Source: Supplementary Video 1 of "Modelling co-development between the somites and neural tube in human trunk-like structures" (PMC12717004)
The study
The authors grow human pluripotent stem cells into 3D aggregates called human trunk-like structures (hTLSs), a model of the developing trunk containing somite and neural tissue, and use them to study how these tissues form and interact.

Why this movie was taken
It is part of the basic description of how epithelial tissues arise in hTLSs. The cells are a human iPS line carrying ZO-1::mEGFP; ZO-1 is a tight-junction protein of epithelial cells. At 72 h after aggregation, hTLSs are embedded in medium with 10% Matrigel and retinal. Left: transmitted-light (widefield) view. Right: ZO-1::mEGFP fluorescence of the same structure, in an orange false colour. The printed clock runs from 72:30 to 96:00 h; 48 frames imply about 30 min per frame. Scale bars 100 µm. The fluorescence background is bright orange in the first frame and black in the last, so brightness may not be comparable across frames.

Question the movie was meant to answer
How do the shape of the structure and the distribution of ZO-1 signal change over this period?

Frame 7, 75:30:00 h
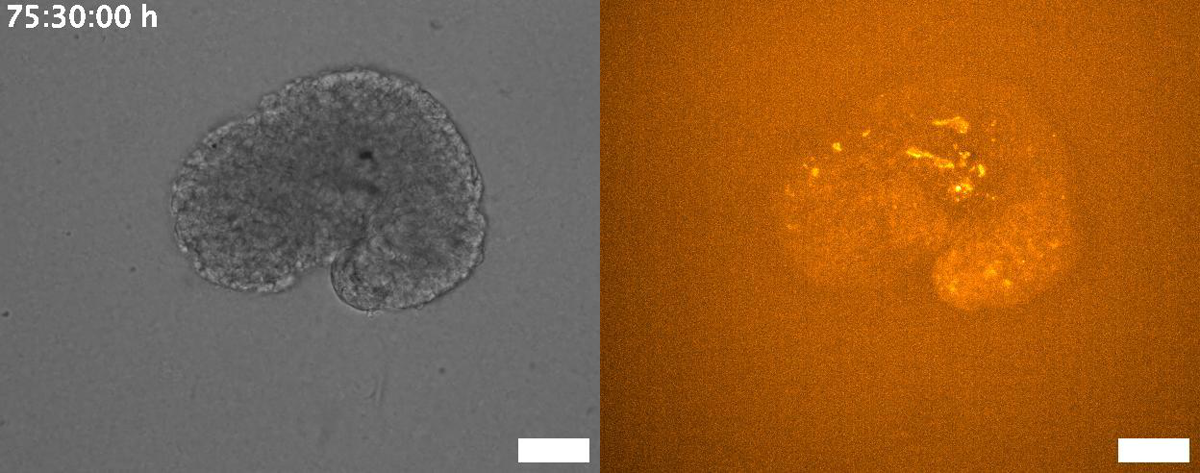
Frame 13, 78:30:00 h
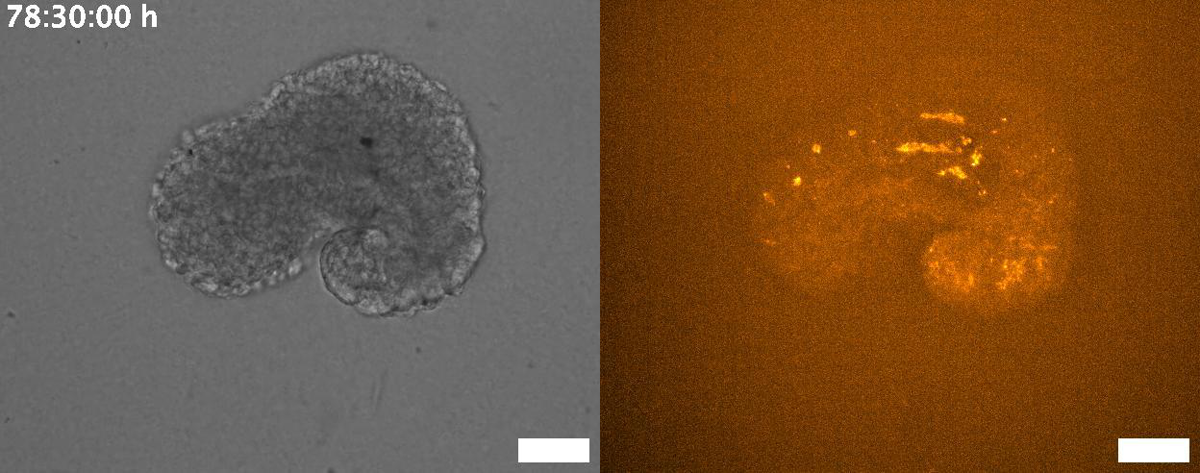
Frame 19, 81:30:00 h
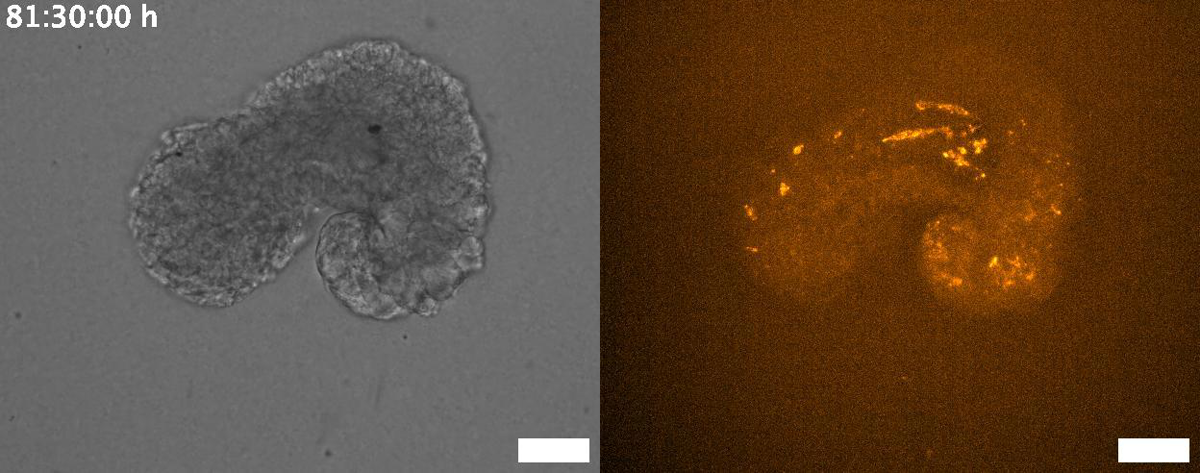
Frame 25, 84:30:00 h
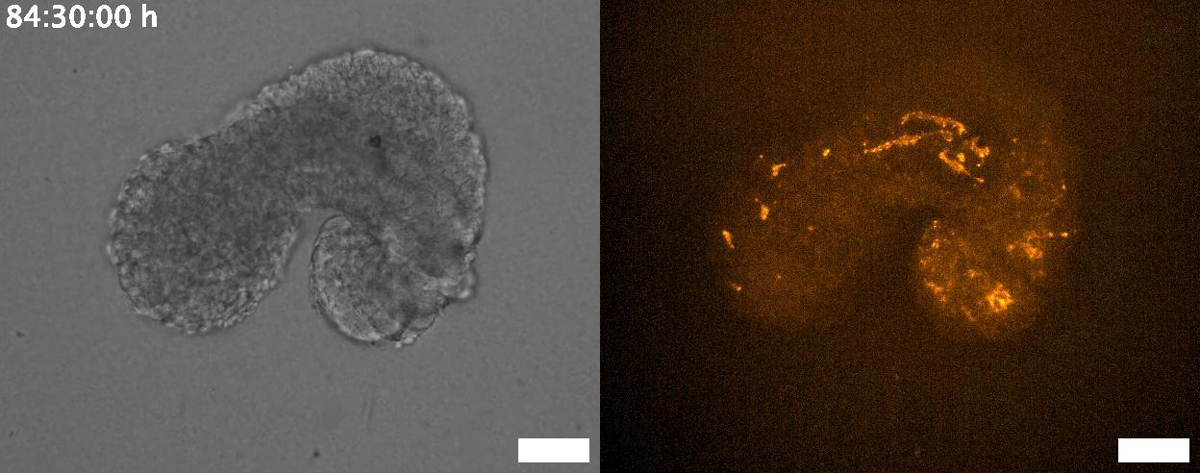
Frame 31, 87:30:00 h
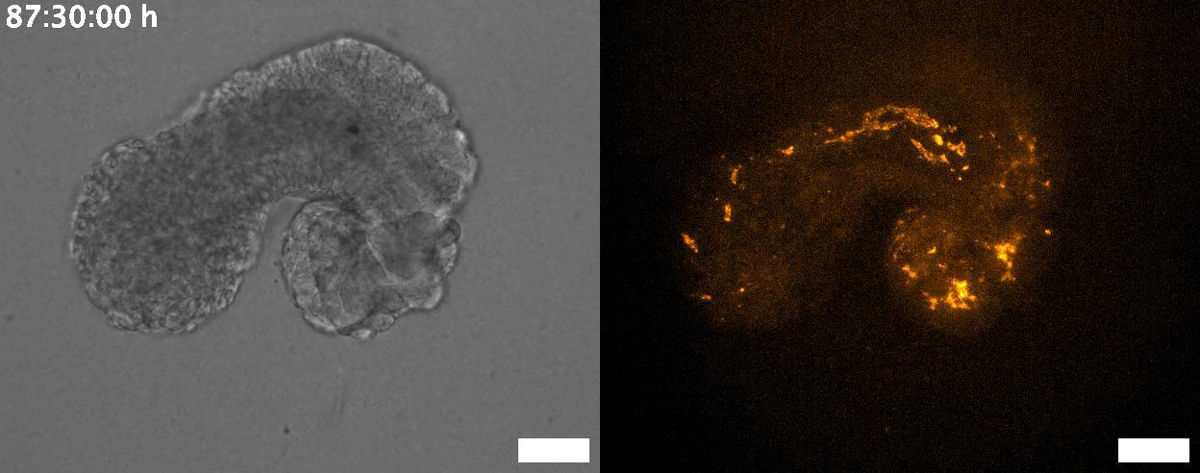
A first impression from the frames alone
One apical axis forms by stepwise merging of several separate surfaces, resembling multi-lumen resolution. Seen: three roughly parallel ZO-1 strands (about 78:30) do not extend as one line. The upper two approach and form a loop that closes by about 90:30. The third joins at its lobe-side end by 90:30, and the enclosed eye-shaped gap narrows until 96:00. Known: in secondary neurulation, several small lumens can coalesce, whereas primary neurulation folds one sheet. Inference: this human trunk-like structure may build its neural axis by sequential merging of independently polarised patches. The late fork repeats the earlier loop, so one tilt does not easily explain both.

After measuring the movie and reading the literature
Separate tight-junction patches merge into one neural tract
In one human stem-cell trunk structure, several separate patches of tight-junction protein draw together over a day into one continuous line, which the authors already report as epithelial cysts merging to build a neural tube.

Not tested, and needed: connectivity in 3D, a lumen or neural marker on these strands, and a second live structure. Everything here rests on one structure.

Tight junctions mark where epithelial cells face a lumen, so ZO-1 shows where a tube's inner surface forms. The first reader saw three ZO-1 strands, presumed neural, become one, and proposed an axis built by merging separate surfaces.

The pixels support the observation in 1 of 1 structure, for 2 of 2 gaps. Early frames show separate bars and puncta. After aligning on a dark speck in the tissue, the upper pair goes from 41 um at frame 19 to 23 um at frame 31 and is one peak from frame 35. The third strand is still 39 um from the rest at frame 34, and one with it from frame 45. The largest connected ZO-1 object rises from about a third of axis signal to 0.7-0.9 at permissive thresholds. Stricter ones rise later and flicker, so I give no single joining time.

Two results cut against a neat story. At the lobe end the outer strands converge from the first frames, 99 um to 40 um by frame 34, so the approach is continuous and only the mid-axis closure is ordered. And the third gap drops from 36 to 24 um exactly where the sample jumps, at frame 36. Strand shape is well preserved across that jump and narrowing continues afterwards, so tilt is unlikely to be the whole cause. The third strand is also no newcomer: its puncta are there at the start.

The interpretation is reasonable but incompletely tested. The Methods do not say whether the live image is a slice or a projection. A single folded surface linked out of plane would look similar, and branched tubes occur in this line. Neural identity is inferred from another structure, fixed at 120 h, with PAX6 around a ZO-1 line. The other two movies lack ZO-1.

The source paper already makes this claim. It says epithelial cysts "progressively merged to generate a contiguous tract", cites this movie, and compares it to secondary neurulation. Extended Data Fig. 1k enlarges these strands. I add only spacing.

One caution: a study of 108 human embryos reports a single lumen in secondary neurulation, with multiple lumens from later splitting, unlike chick. If the merging is real in 3D, it resembles chick more than the human tail. That contrast is my inference.

Verdict: observation confirmed, interpretation partly supported, already in the source paper.

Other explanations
1. One folded or branched apical surface, connected out of plane from the start, that straightens or flattens (about 20%). For: branched tubes occur in this line; a 2D view cannot exclude links in z. Against: early signal is discrete puncta that grow and then join. Not testable here.
2. Rotation or tilt bringing separate strands into overlap (about 8%). For: shifts at f20-22 and f36; the 36 to 24 um drop at f36; speck-to-top distance goes from 124-139 um to 149-159 um. Against: strand shape at f36 is as well preserved as at other steps; gaps narrow before and after; from f37 to f46 the second gap closes while speck-to-top stays at 149-159 um.
3. Display scaling creating apparent continuity (about 2%). Against: peak spacing does not depend on brightness, and relative thresholds show the same trend, though noisily.
4. Tissue elongation as the driver: a mechanism for the main reading, not a rival; untested. Segmented area goes from 110,000 to 228,000 um2, f1-f46 (the f34 segmentation failed and is ignored).

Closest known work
PMC12717004 (source; opened): nearest. Same movie, same merging, same secondary-neurulation reading. Left as new: only spacing numbers from one structure.
PMC11620743 (opened): human embryo tails form a single secondary lumen, with multiple lumens read as later splitting; it describes chick as coalescing several lumens and credits the SMAD3-driven intercalation to Gonzalez-Gobartt et al. 2021, which I did not find or open. Fixed embryos, opposite sequence.
PMC11469962 (passages opened): human RA-gastruloids with somites and a neural tube; the passages returned cover apical polarity and tube length, none lumen merging.
PMC8097322 (abstract only): engineered fusion of airway organoids into a continuous lumen; different tissue.

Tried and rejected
Intensity over time: rejected, background and contrast change. A single joining time: rejected, thresholds disagree and flicker. My first-draft statement that the third gap does not begin to narrow until the first has closed: rejected, columns 150-160 contradict it. Tilt as sole cause: disfavoured, not excluded. "The late fork repeats the loop": partly rejected, the third strand's precursors are there from the start. "Largest gap anywhere" as a column-free measure: too noisy, it picks up stray puncta (f36, f48). Replication: other movies lack ZO-1.

